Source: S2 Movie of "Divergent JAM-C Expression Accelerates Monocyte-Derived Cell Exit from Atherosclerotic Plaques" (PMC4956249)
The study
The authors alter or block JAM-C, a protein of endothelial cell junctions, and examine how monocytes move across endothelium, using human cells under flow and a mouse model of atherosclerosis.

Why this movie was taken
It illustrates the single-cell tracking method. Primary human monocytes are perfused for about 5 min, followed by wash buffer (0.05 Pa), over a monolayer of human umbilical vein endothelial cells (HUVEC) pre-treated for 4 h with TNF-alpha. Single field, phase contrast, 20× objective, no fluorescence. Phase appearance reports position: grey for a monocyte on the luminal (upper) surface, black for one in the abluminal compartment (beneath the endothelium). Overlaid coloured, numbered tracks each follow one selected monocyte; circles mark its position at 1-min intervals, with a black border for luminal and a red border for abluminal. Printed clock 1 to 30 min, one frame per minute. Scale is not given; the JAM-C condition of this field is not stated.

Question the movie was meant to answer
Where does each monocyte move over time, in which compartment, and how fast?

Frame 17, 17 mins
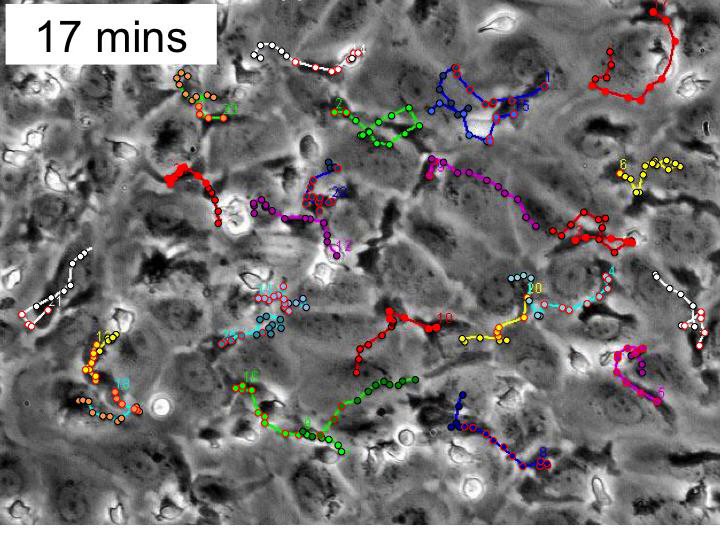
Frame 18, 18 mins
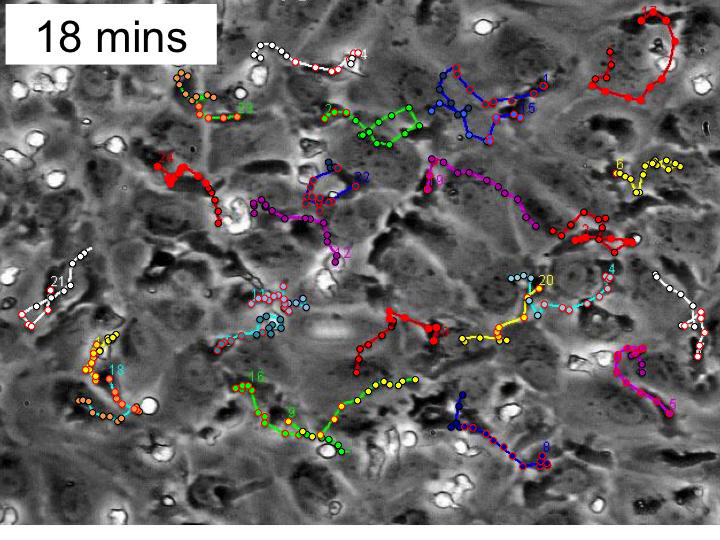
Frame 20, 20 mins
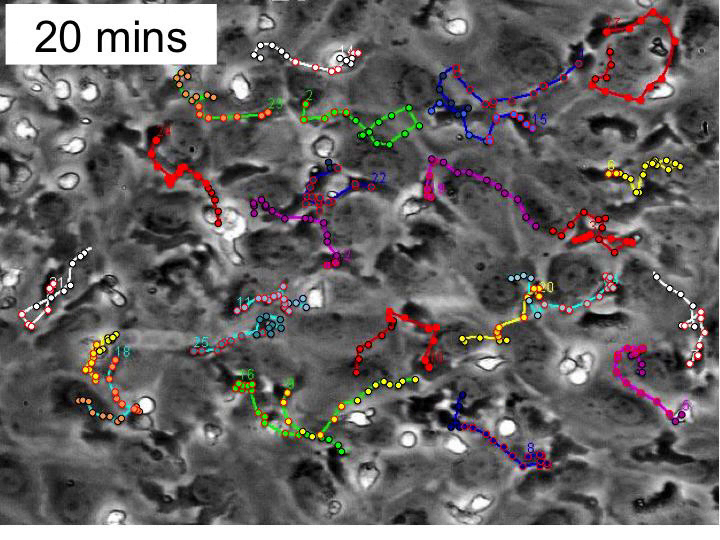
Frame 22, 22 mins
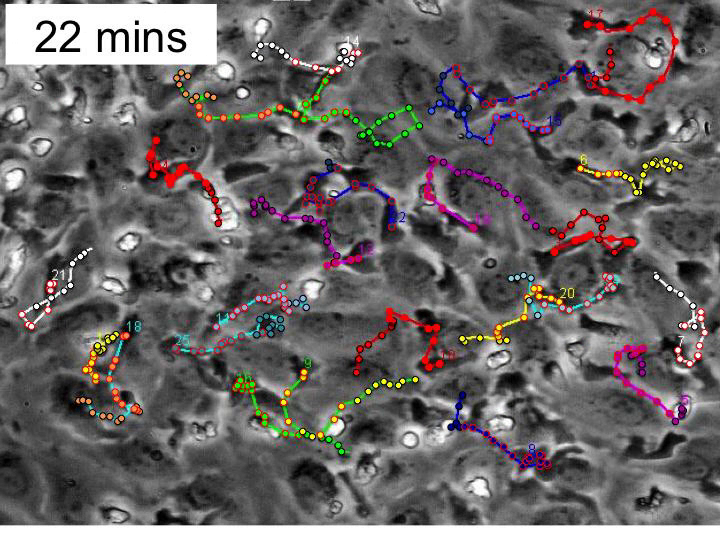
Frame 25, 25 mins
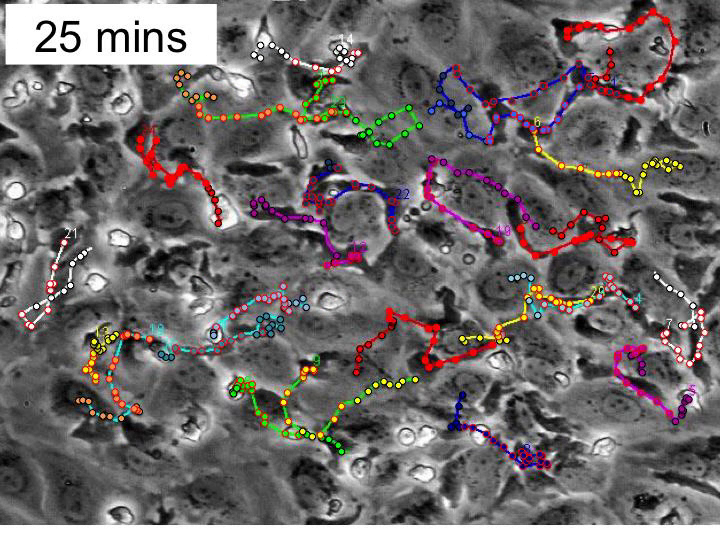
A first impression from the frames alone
Returned monocytes stay attached and mostly stop travelling. The frames show no returned tracked monocyte lost by 30 min despite continuing flow. Most remain beside where they emerged, although the same cells had crawled or run before return; cell 5 creeps slowly. Inference: return may come with a change of motile state, or the cell body may be up while a foot remains in the junction, which would also explain cell 9's quick re-entry. If so, some events scored as return are a parked intermediate rather than completed re-entry to blood. Later returners were watched for only a few minutes.

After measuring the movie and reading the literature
Monocytes that climb back out slow down
In one movie, 8 of 9 white blood cells that crawled under a blood-vessel lining and came back up then moved at about half their first crawling speed while staying attached, but most did not truly park and the reason is untested.

Missing tests first: no luminal cell known never to have crossed is available at 23-30 min, and no z-stack, shear step or longer view of this field. Cause is therefore untested.

Monocytes on an inflamed endothelial layer normally land, crawl and slip beneath. In this field some come back up. The first reader noted that eight returned cells stay attached and mostly stop, and suggested a changed motile state or a foot left in the junction.

All eight are still attached at 30 min, 4-13 min after surfacing. From the printed track circles they move at 3.9 px per min after return against 8.8 in their first luminal crawl, a fall in 8 of 8, also for matched three-minute windows. A ninth cell, 9, does not slow: its single returned step is 10.8 px before it goes under again. Cell 25 shows no drop against its last three luminal minutes. So the count is 8 of 9. The authors' S3 table shows the same fall for two more cells of this field, to 0.91 and 1.29 um/min. 'Stop' is too strong: only cell 8 is near-stationary, most jiggle or shift up to about one diameter, and cell 5 crawls away. In S1 Movie one unlabelled apparent returner stays attached but creeps.

Attachment alone is ordinary: shear is low, over 90% of adherent monocytes go on to cross, and tracked cells were chosen. A loss of a few percent per minute is not excluded.

Ageing is a partial rival. First-pass luminal cells 2, 3 and 6 were not slowed 7-13 min after capture, and cell 3 was fast beneath the layer until its return. But cells 14 and 16 had stopped making progress before they surfaced, so emergence is not always the switch.

No foot is seen in phase contrast, and none can be excluded for seven of eight cells; only cell 5 clearly clears its exit point.

The paper tabulates post-return positions for two cells but averages speed only after capture and after first crossing, and in the passages read does not discuss post-return motility. The nearest paper opened shows a mouse neutrophil re-entering a venule and crawling for minutes before release. What remains new is a within-cell halving of monocyte speed in one field; two key older papers were not readable. The practical point is modest: scoring return after one minute counts emergence, not release.

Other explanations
(1) Ordinary firm adhesion plus tracking choice explains 'none lost' (about 85% for that half). For: 0.05 Pa is low; over 90% of adherent monocytes cross. Against: nothing seen.

(2) Slowing with clock time or cell age, with no special role for return (about 30%). For: return always comes later; slowing precedes it in cells 14 and 16; table cell A slows about 8 min before return. Against: table cell 3 fast until it returns; first-pass luminal cells 2, 3 and 6 not slowed at 7-13 min after capture; one untracked luminal cell of unknown history covers 11-25 px/min at f27-30 (my reading).

(3) Parked intermediate with part of the body in the junction (about 15% as main cause). For: cell 8 stays within 2 px; cell 9 re-enters after two luminal frames; rTEM is scored at 1 min or more. Against: cell 5 leaves; cells 11, 14 and 25 shift about one cell diameter, which a tether might still allow; no foot seen.

(4) Tracking artefact: rounded cells give less shape jitter (about 15% contribution). For: returned cells are often rounder. Against: net 4-min displacement also halves.

(5) Drift or repeated frames: unlikely; track circles and nuclei stay registered and cell shapes change.

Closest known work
Nearest opened: PMC4504024 (Colom 2015, passages): in vivo a neutrophil re-enters the lumen from 5 min and 'eventually crawls back into the circulation' at 13 min. Same: an adherent luminal phase of minutes after return. Differs: neutrophil, mouse, one illustrated cell, released, no speed comparison.

PMC4956249 (source, opened): same cells; post-return rows tabulated for 2, uninterpreted.
PMC8284598 (Barkaway 2021, passages): staged neutrophil return over 26-46 min; no post-return motility in passages read.
PMC12523990 (passages): monocyte rTEM on HUVEC under flow; timing and dwell only.
PMC13403075 (passages): same phase scoring; abluminal dwell only.
PMC7753044 (passages): brain neutrophils re-enter and are swept away, the opposite outcome.

Left as new: only the within-cell halving of speed after return in monocytes. Bradfield 2007 and Buckley 2006 did not appear in searches and were not read; either may contain it.

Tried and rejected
Automatic bright-cell linking over f15-30 for detaching luminal cells gave 31 'lost' candidates; on inspection many had turned black or crawled out of range and a few stay unresolved, so detachment of untracked returners is not measured. Two possible fast untracked returners (near 680,115 and 80,200) look like separate luminal cells passing a black cell, not returners. A round untracked cell near cell 18 was a late luminal arrival that drifts and then appears to go under. Flow streaks persist late (for example f18, f28); their origin is unknown, so upstream detachment is possible.

